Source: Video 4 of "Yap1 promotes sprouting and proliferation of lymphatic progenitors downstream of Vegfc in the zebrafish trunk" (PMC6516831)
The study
The authors use yap1 mutant zebrafish, cell transplantation, fluorescent reporters and live confocal imaging to ask whether Yap1 has a part in forming the lymphatic vessels of the embryonic trunk, and how it relates to the growth factor Vegfc.

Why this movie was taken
It is the control for two movies of maternal-zygotic yap1 mw48 mutants. It shows a sibling embryo (exact genotype not stated), immobilised with tricaine and mounted on its side in agarose, imaged from 32 to 65 hours post fertilisation. Green, Tg(fli1a:nEGFP), marks endothelial nuclei; red, Tg(-5.2lyve1b:DsRed2), marks venous and lymphatic endothelium. Single panel, both colours merged; the related figure uses maximum projections. Labels mark the dorsal aorta (DA) and posterior cardinal vein (PCV). The printed clock runs from 00:00 to 33:07 (hours:minutes); the frame interval is not stated. Scale bar 25 µm.

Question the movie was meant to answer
How do venous and lymphatic endothelial cells in the trunk behave over this period in a control embryo?

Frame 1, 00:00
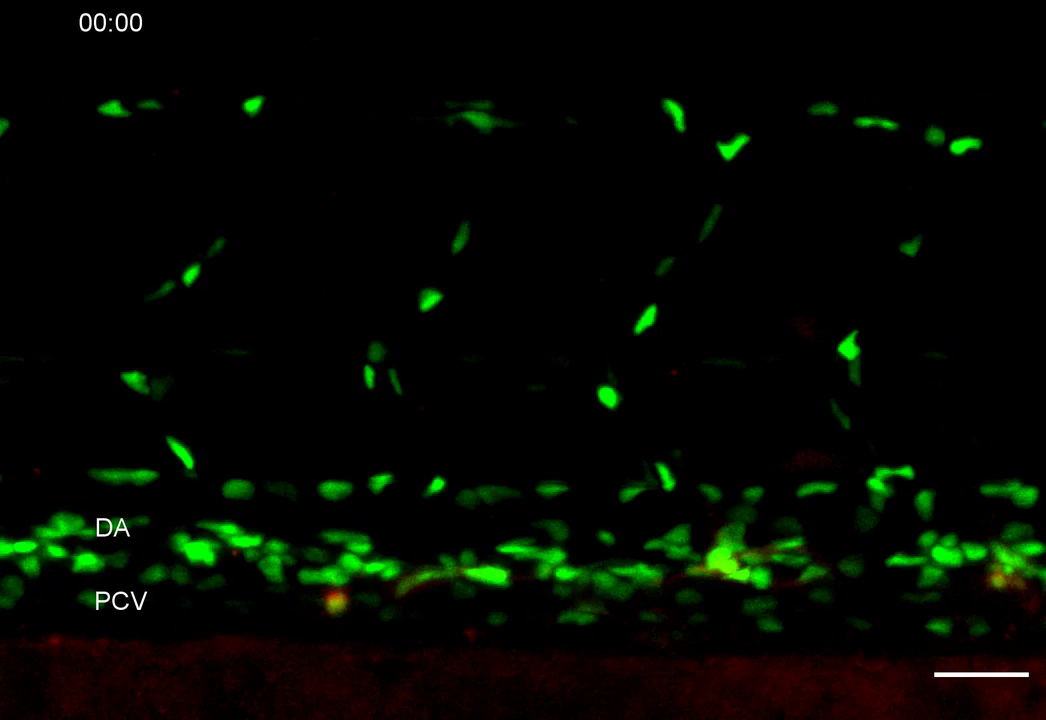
The trunk's blood circuit is largely laid out and its lymphatic system has yet to form. Endothelial nuclei already line the dorsal aorta, run up the intersegmental vessels between the somites and reach the dorsal longitudinal vessel, so the primary, artery-derived sprouts have risen and begun to join. Nuclei are densest between the aorta and the cardinal vein, where the aortic floor and venous roof lie together, and are sparser along the vein's floor.

The lyve1b reporter, which marks venous and lymphatic identity, is weak and patchy: a few cells along the vein carry it, one cluster at the venous roof most clearly, with thin processes running mostly along the vessel. Such cells are possible sprout founders, but one frame cannot show that they will leave. No lyve1b-positive cell sits at the horizontal myoseptum midway up the trunk.

From other work, Vegfc acting through Flt4 drives secondary sprouting from the vein at about this age. Some sprouts connect to intersegmental vessels and turn them into veins; others settle at the myoseptum as parachordal lymphangioblasts, which later migrate to build the thoracic duct and other trunk lymphatics. This sibling provides the normal sequence against which loss of Yap1 can be judged: departure from the vein, cell number, migration and assembly.

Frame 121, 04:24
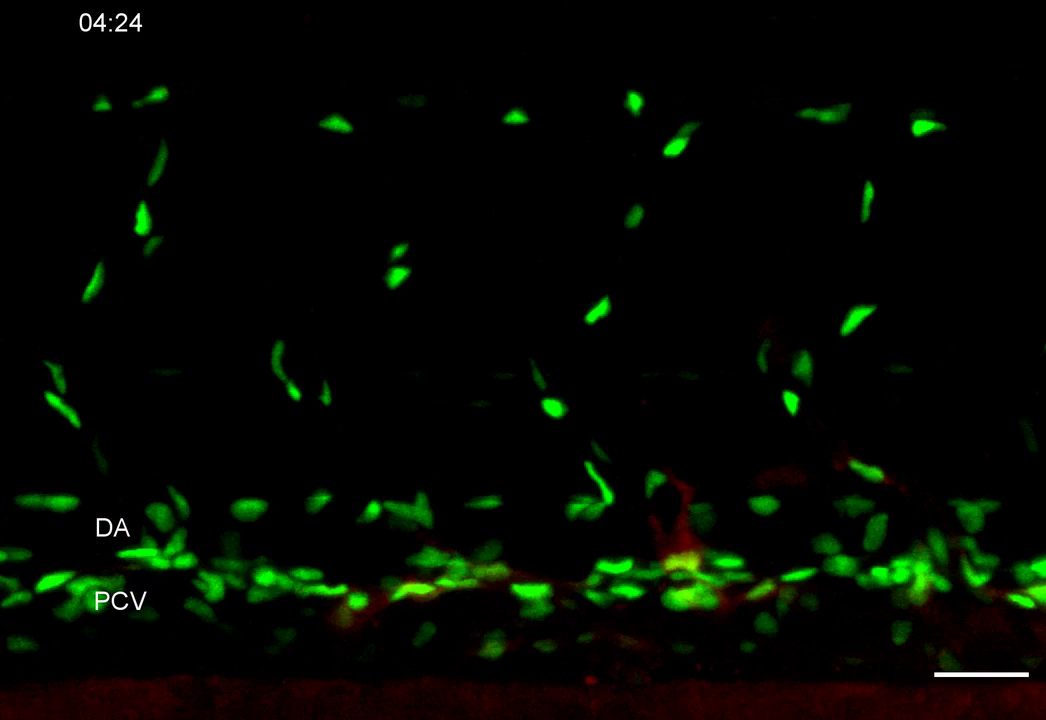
Venous endothelium has begun secondary sprouting. The lyve1b-positive cluster flagged earlier at the venous roof is now a founder: a process reaches the level of the aortic roof by about 01:50, passes it by 02:56, and is broader and forked by 04:24. The brightest nuclei remain at its base, but a slim nucleus with little lyve1b signal stands beside the process at 04:02 and sits at the tip of the fork by 04:24, so the cytoplasm led and a first cell body is probably following. Probably Vegfc–Flt4 signalling drives this protrusion, though neither is reported here.

Toward one end of the field, another lyve1b-positive process is clear by 02:34. Its elongated nucleus rises from the venous roof at 02:56 and lies above the aortic roof, near an intersegmental vessel, by 04:24. Beside the aorta label, nuclei also climb from the venous roof with little lyve1b signal, possibly another sprout. Departures are thus staggered.

In one intersegmental vessel, nuclei move dorsally away from the aorta, so the primary vessels are still rearranging. The lyve1b reporter strengthens along part of the vein, but no lyve1b-positive cell has settled at the myoseptum; sprout fate remains open.

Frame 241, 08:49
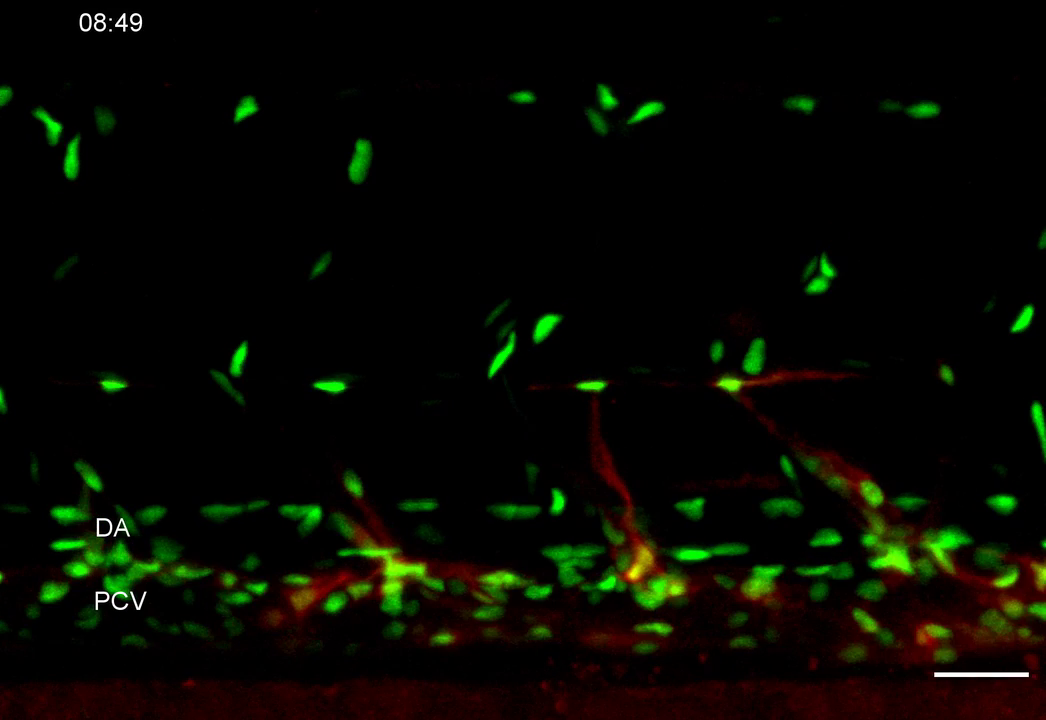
Venous-derived cells have now reached the horizontal myoseptum and begun forming the parachordal lymphangioblast pool. The first is probably the nucleus climbing beside the aorta label: it stands above the aortic roof at 05:31 and has gone from there by 05:53, when a flattening nucleus appears at the myoseptum about 20 µm higher. A faint lyve1b-positive process extends from it only around 07:00–07:43, so weak reporter does not rule out a lymphatic fate. The first lyve1b-bright migrant, the elongated cell noted above the aorta, climbs beside an intersegmental vessel, arrives around 06:37–07:21, and turns sideways, its process extending along the myoseptum.

The founder sprout is slower. Its tip nucleus lingers above the aorta until 08:05; by 08:27 a flat nucleus, probably that one, sits at the myoseptum. A lyve1b-bright tail still reaches the vein with another nucleus at its base, so the tail may belong to a second cell. Between these sites, one more nucleus with little lyve1b signal rises from near the aorta and has flattened at the myoseptum by 08:27.

The vein keeps supplying cells: several nuclei follow behind the lyve1b-bright migrant, and a fresh sprout rises elsewhere. From other work, motor axons and chemokines guide cells along the myoseptum; neither is labelled here. Whether any sprout has joined an intersegmental vessel remains unresolved.

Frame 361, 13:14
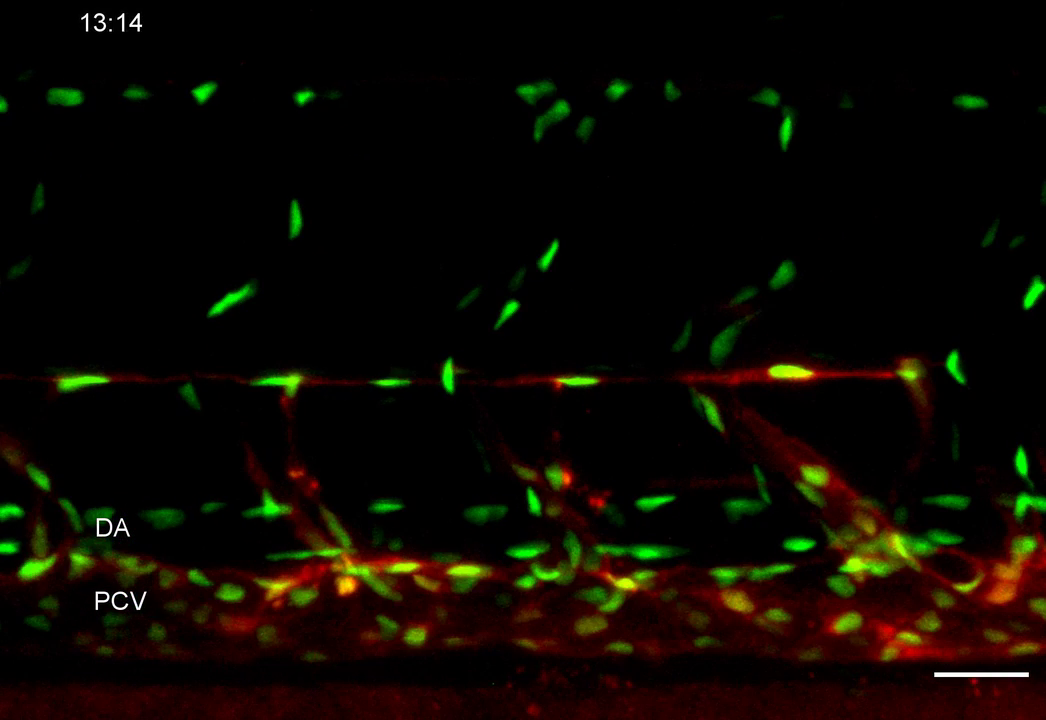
Venous-derived cells have now linked into a nearly continuous lyve1b-positive chain along the horizontal myoseptum, although one trailing cell is probably lost. The first lyve1b-bright migrant slides along the myoseptum, and its process meets another settled cell. Below that cell, a second nucleus leaves the vein around 10:18, climbs a thin strand and joins it between 12:30 and 13:14, so cells can follow an existing path.

The founder's tail is one piece at 10:18, with a lyve1b-bright nucleus at its base. By 10:40 it has blebbed into fragments, and by 11:46 that nucleus can no longer be found, which favours death of a trailing cell over a simple severed process; no death marker is present. In the neighbouring sprout, a nucleus at the bend at 10:40 is stretched along the process toward the chain at 11:02 and has reached it by 11:24; two nuclei then separate by 11:46. This second nucleus is therefore a follower rather than a daughter. The lyve1b-bright process beside it also fragments, but faint threads still run toward the vein at both sites.

The broad sprout behind the first migrant stays anchored to the vein and now ends against an intersegmental vessel, a candidate venous connection; without blood flow or a lumen marker, this remains unproven.

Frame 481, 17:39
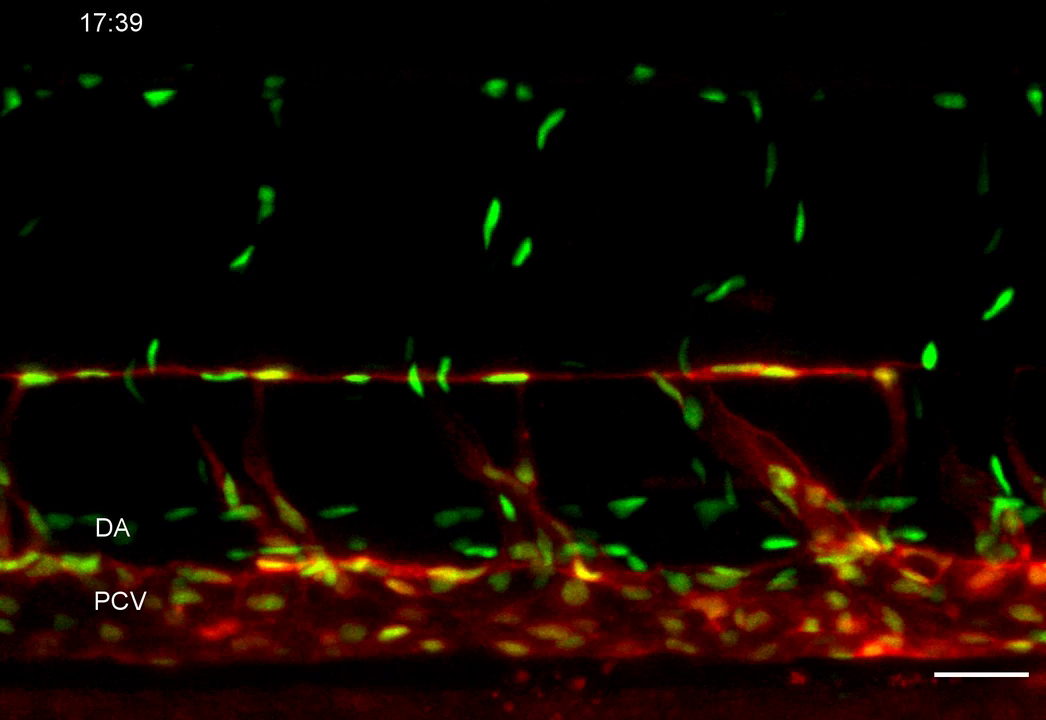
The parachordal lymphangioblast pool is now expanding at the myoseptum itself, while the chain stays continuous. In the first lyve1b-bright migrant, EGFP spreads through the cell body at 13:59 and two adjacent nuclei are clear by 15:27, as expected when the nuclear envelope breaks down at mitosis. The most distant settled cell also goes from one flat nucleus to two in place by 16:55, so division is likely there as well. The founder's nucleus is still single at 17:39.

As the bright fragments clear, the ties to the vein recover. Near the aorta label a beaded thread becomes a broader lyve1b-positive strand by 16:11, and the founder keeps a thin one with a nucleus waiting at its lower end. Fragmentation has therefore not cost the chain these ties.

The broad sprout is now brighter along its edges, suggesting a tube. In the intersegmental vessel above it, EGFP fills one cell at 13:14 and two nuclei appear by 13:36, a likely division; one of the nuclei there then moves ventrally past the myoseptum to the sprout's tip by 14:43, strengthening the case for a venous connection. Slanted sprouts elsewhere also approach intersegmental vessels beside strands reaching the chain, so neighbouring cells may take both fates. Venous lyve1b signal has strengthened too.

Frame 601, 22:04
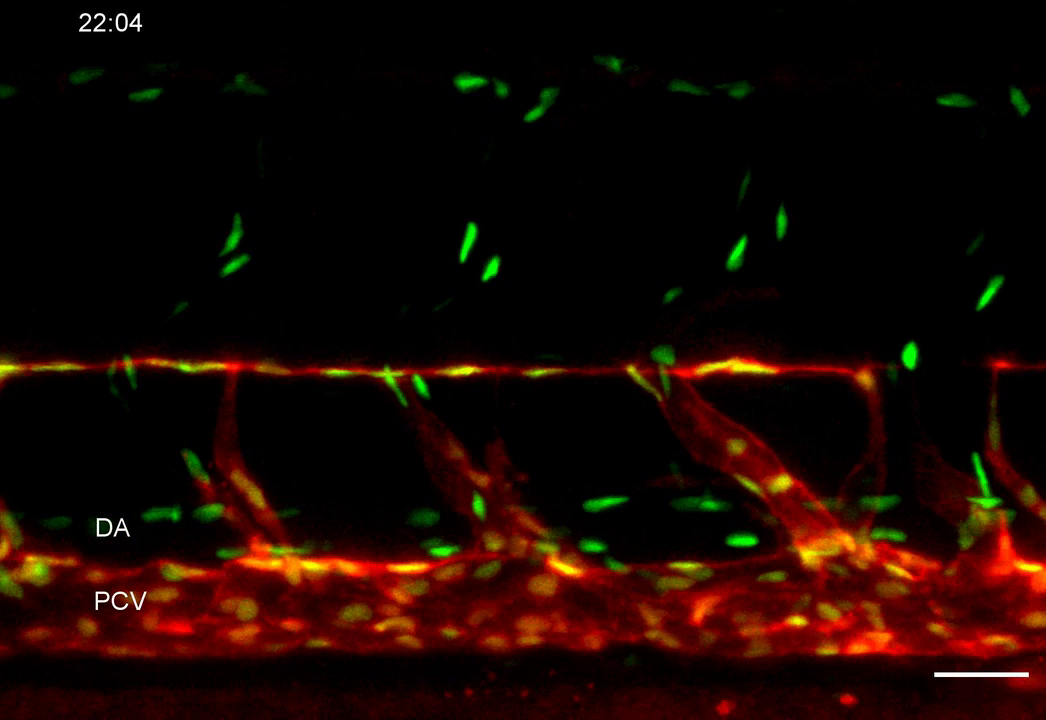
The fates of the secondary sprouts are separating: some are becoming tubes, others feed the myoseptal chain, and one is withdrawing. The broad sprout widens and keeps sharp lyve1b-positive walls. The nucleus that had come down to its tip turns back dorsally, reaching the myoseptum by 18:45, and another further up the adjoining intersegmental vessel also rises. From other work, cells in intersegmental vessels that become veins migrate against the flow (PMC6294260); flow is not visible here, but the movement fits a venous connection. Within this sprout, a compact, bright nucleus at 20:36 gives way to spread EGFP at 20:58 and two separate nuclei at 21:20, a likely division.

Nearest the aorta label, a slanted sprout loses its lyve1b-positive tip between 20:36 and 21:42, leaving a nucleus with little lyve1b signal above the aortic roof. From other work, sprouts often join intersegmental vessels only transiently and let go of those that stay arteries (PMC6737902), which may be happening here.

In the middle of the trunk, the founder's nucleus becomes two by 18:45, probably by division. The nucleus waiting in the tie stretches up the strand at 19:08 and joins them by 19:30. The strand then thins and is fragmenting by 22:04. Its slanted neighbour broadens toward an intersegmental vessel.

Other ties persist. At one end a late sprout reaches the myoseptum with a nucleus following, but a gap still separates it from the chain.

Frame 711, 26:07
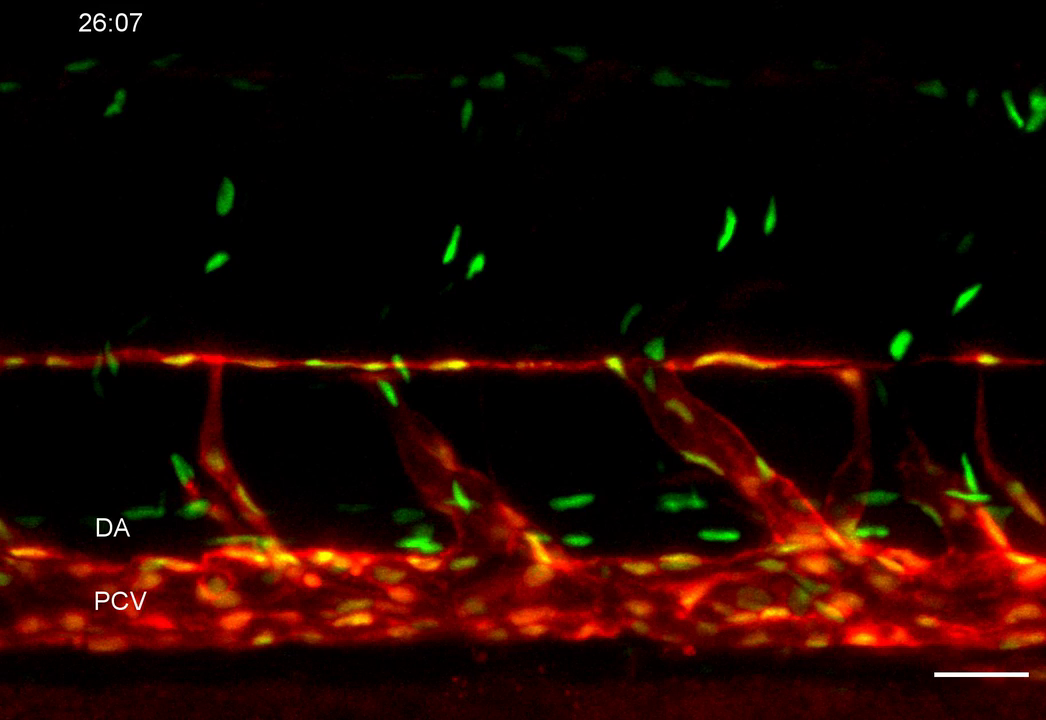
The secondary sprouts are now maturing along their separate paths, and the chain is probably losing a cell. In the broad, presumably venous sprout, the rounded nuclei become curved or flattened along its lyve1b-positive walls, as expected when cells line a lumen. Its slanted neighbour also widens toward an intersegmental vessel, whereas the sprout that withdrew near the aorta label remains a stub. Above the broad sprout, an intersegmental nucleus moves ventrally toward the junction after 23:55, so traffic there is not only dorsal.

Beside that stub, the persistent tie adds a cell: EGFP spreads through it at 22:26–22:48, and two nuclei lie in the strand by 23:55, a likely division.

The mid-trunk tie briefly regains a continuous thin process to the chain by 23:11, then fades, leaving almost nothing by 26:07. Above it, one elongated chain nucleus thins, then breaks from 23:55 into separate EGFP-positive bodies, three of which are left by 26:07. Such nuclear fragmentation makes death of this cell the likeliest reading, though no death marker is present; the lyve1b-positive strand itself stays unbroken.

At the late sprout, the nucleus reaches the myoseptum by 23:11, and lyve1b-positive processes then narrow the gap to the chain. Its venous tie and others persist, so detachment remains asynchronous. No thoracic duct is evident beneath the aorta yet.

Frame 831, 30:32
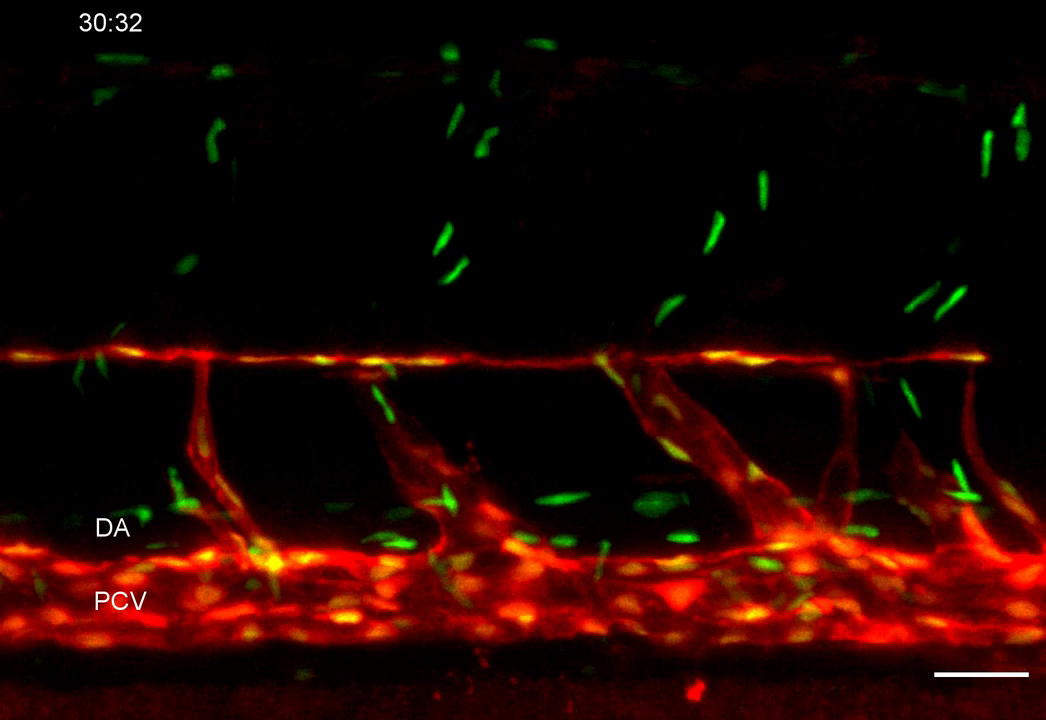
The myoseptal chain is mostly consolidating after the loss of a nucleus, while the intersegmental vessels still add and move cells. In the vessel near the late sprout, the compact endothelial nucleus at the myoseptum dims by 26:51 and is replaced by two at 27:13. These then separate, one above the myoseptum and one below, a likely division feeding both parts of the vessel. Beside the broad sprout, the nucleus that had been moving ventrally continues down to the junction and dims, while another that had rested at the junction moves dorsally. Cells thus travel in both directions there, perhaps in left and right vessels overlaid in the image.

Over the lost mid-trunk tie, the last EGFP-positive bodies disappear between 27:57 and 28:19 and no nucleus replaces them by 30:32, which supports cell death; the strand nevertheless becomes smooth, so processes of neighbouring cells probably span the gap. Where the broad sprout meets the chain, EGFP fills one cell at 29:48, as at mitosis.

The late sprout's cell strengthens its process toward the chain, leaving only a faint stretch between them, and by 30:32 has lost the opposite process, probably by retraction. Other venous ties persist. The broad sprout keeps its curved wall nuclei. From other work, parachordal cells leave the myoseptum along arteries at around 60 hours; no lyve1b-positive cell has clearly done so here, and no thoracic duct is evident.

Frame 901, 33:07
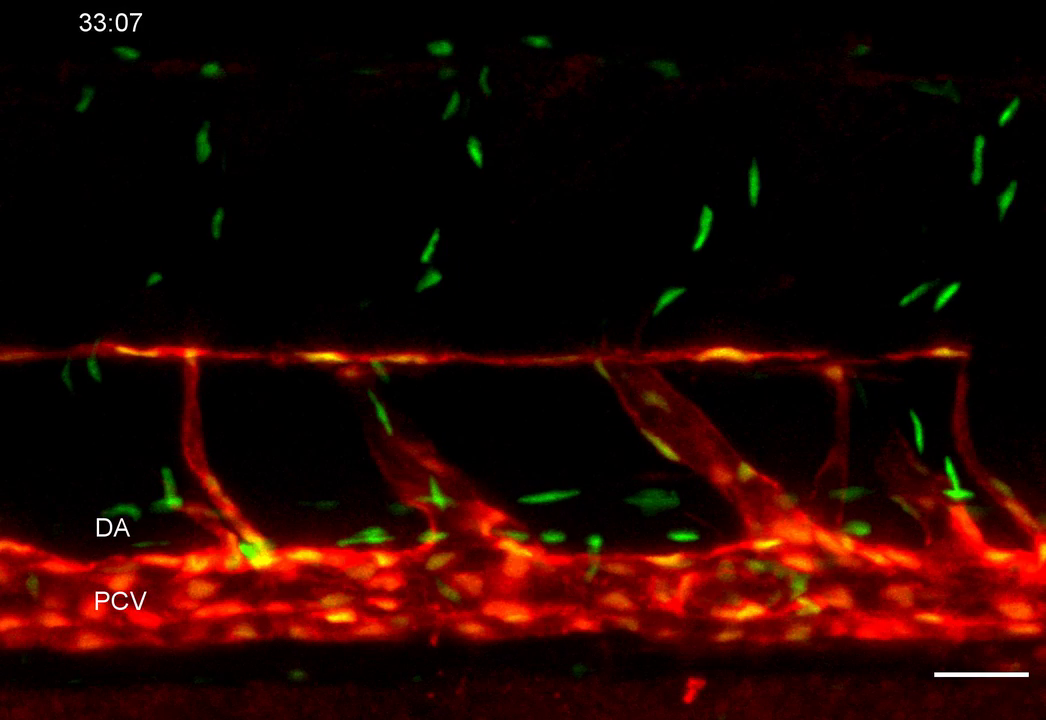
The vein and its sprouts are still feeding the myoseptal chain at about 65 hours. In the persistent tie nearest the aorta label, a nucleus leaves mid-strand, nears the top by 31:38, and then sits at the chain junction, while another stays lower in the strand. This tie therefore still serves as a recruitment path, and its persistence need not mean a failure to detach. At the broad sprout, the junction cell whose EGFP had spread resolves into two nuclei by 32:22: a thin one within the chain, entering the stretch that had lost its nucleus, and one in the sprout's wall. If this is a division, as it appears, its two daughters occupy a lymphatic-looking and a venous-looking position. By contrast, the thin tie beside the broad sprout narrows at its base as one strand of its loop fades.

An intersegmental nucleus above the chain dims at 30:32 and is two by 30:54, which separate dorsally and ventrally: a likely division adding cells to that vessel. At the venous roof, a cell with EGFP beyond its nucleus sends a thin process across the vein by 32:00, then withdraws it; its identity is uncertain.

The late sprout's cell now appears nearly joined to the chain. The control ends with venous-looking connections and a myoseptal chain, but no evident thoracic duct.

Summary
Venous endothelium supplies cells both to a lymphatic precursor pool and to tubes that probably make some intersegmental vessels venous. At 00:00 (about 32 hpf), the artery-derived vessels are laid out, but lyve1b signal is patchy and no lyve1b-positive cell sits at the horizontal myoseptum. Sprouts leave the venous roof from about 01:50. A weakly labelled cell probably reaches the myoseptum first, by 05:53, and the first lyve1b-bright migrant by 06:37–07:21. By 13:14, lyve1b-positive cells form a nearly continuous chain there. It gains cells by likely division, most convincingly at 13:59–15:27, and by followers climbing the ties. It probably also loses some: a trailing cell breaks up from 10:40, and a chain nucleus fragments between 23:55 and 28:19.

Slanted sprouts widen beside intersegmental vessels, and by 26:07 nuclei lie along the walls of the broadest, suggesting a lumen; the one nearest the aorta label instead withdraws from 20:36. Thin ties thin, recover, fade or persist asynchronously. Venous lyve1b signal rises until about 31:00, then levels off. At 33:07 (about 65 hpf), no thoracic duct is evident. Vegfc–Flt4 signalling probably drives sprouting, but this movie reports neither Vegfc, Flt4 nor Yap1 activity.

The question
The movie answers this partly. It clearly shows venous-derived cells sprouting at staggered times (04:24), climbing to the myoseptum (08:49) and linking into a chain (13:14–17:39), which persists to 33:07. Other sprouts broaden against intersegmental vessels (17:39–26:07) or withdraw, but venous connection is inferred without flow or a lumen marker. Division and cell death are likely in several cells, though there is no marker for either, and merged projections and nuclear crowding leave some origins uncertain. The chain's later migration and thoracic duct assembly are not seen. One sibling of unstated exact genotype gives a normal reference, not its variation, and cannot by itself show what Yap1 does.

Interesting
1. Venous ties may be recruitment paths. Followers use them around 10:18–13:14, 11:02–11:24, 19:08–19:30 and 31:38, while the mid-trunk tie has almost gone by 26:07. I am fairly confident of the traffic, less of its purpose. Photoconverting venous cells and cutting single ties by laser would test whether they feed the chain.

2. One cell's daughters may split between venous and lymphatic positions. Slanted sprouts and thin ties rise close together at several sites, and at 29:48–32:22 a cell where the broad sprout meets the chain appears to divide, leaving one nucleus in the sprout's wall and one in the chain. Position is not fate, so this is uncertain. Single-cell lineage tracing with a Prox1 reporter would test it.

3. The chain remains at the myoseptum at about 65 hpf, although in other work cells leave along arteries around 60 hours. Anaesthesia, mounting or illumination may delay them, or timing may vary. The absence is clear in this field; the cause is a guess. Unimaged siblings of matched age and longer recordings would distinguish these.

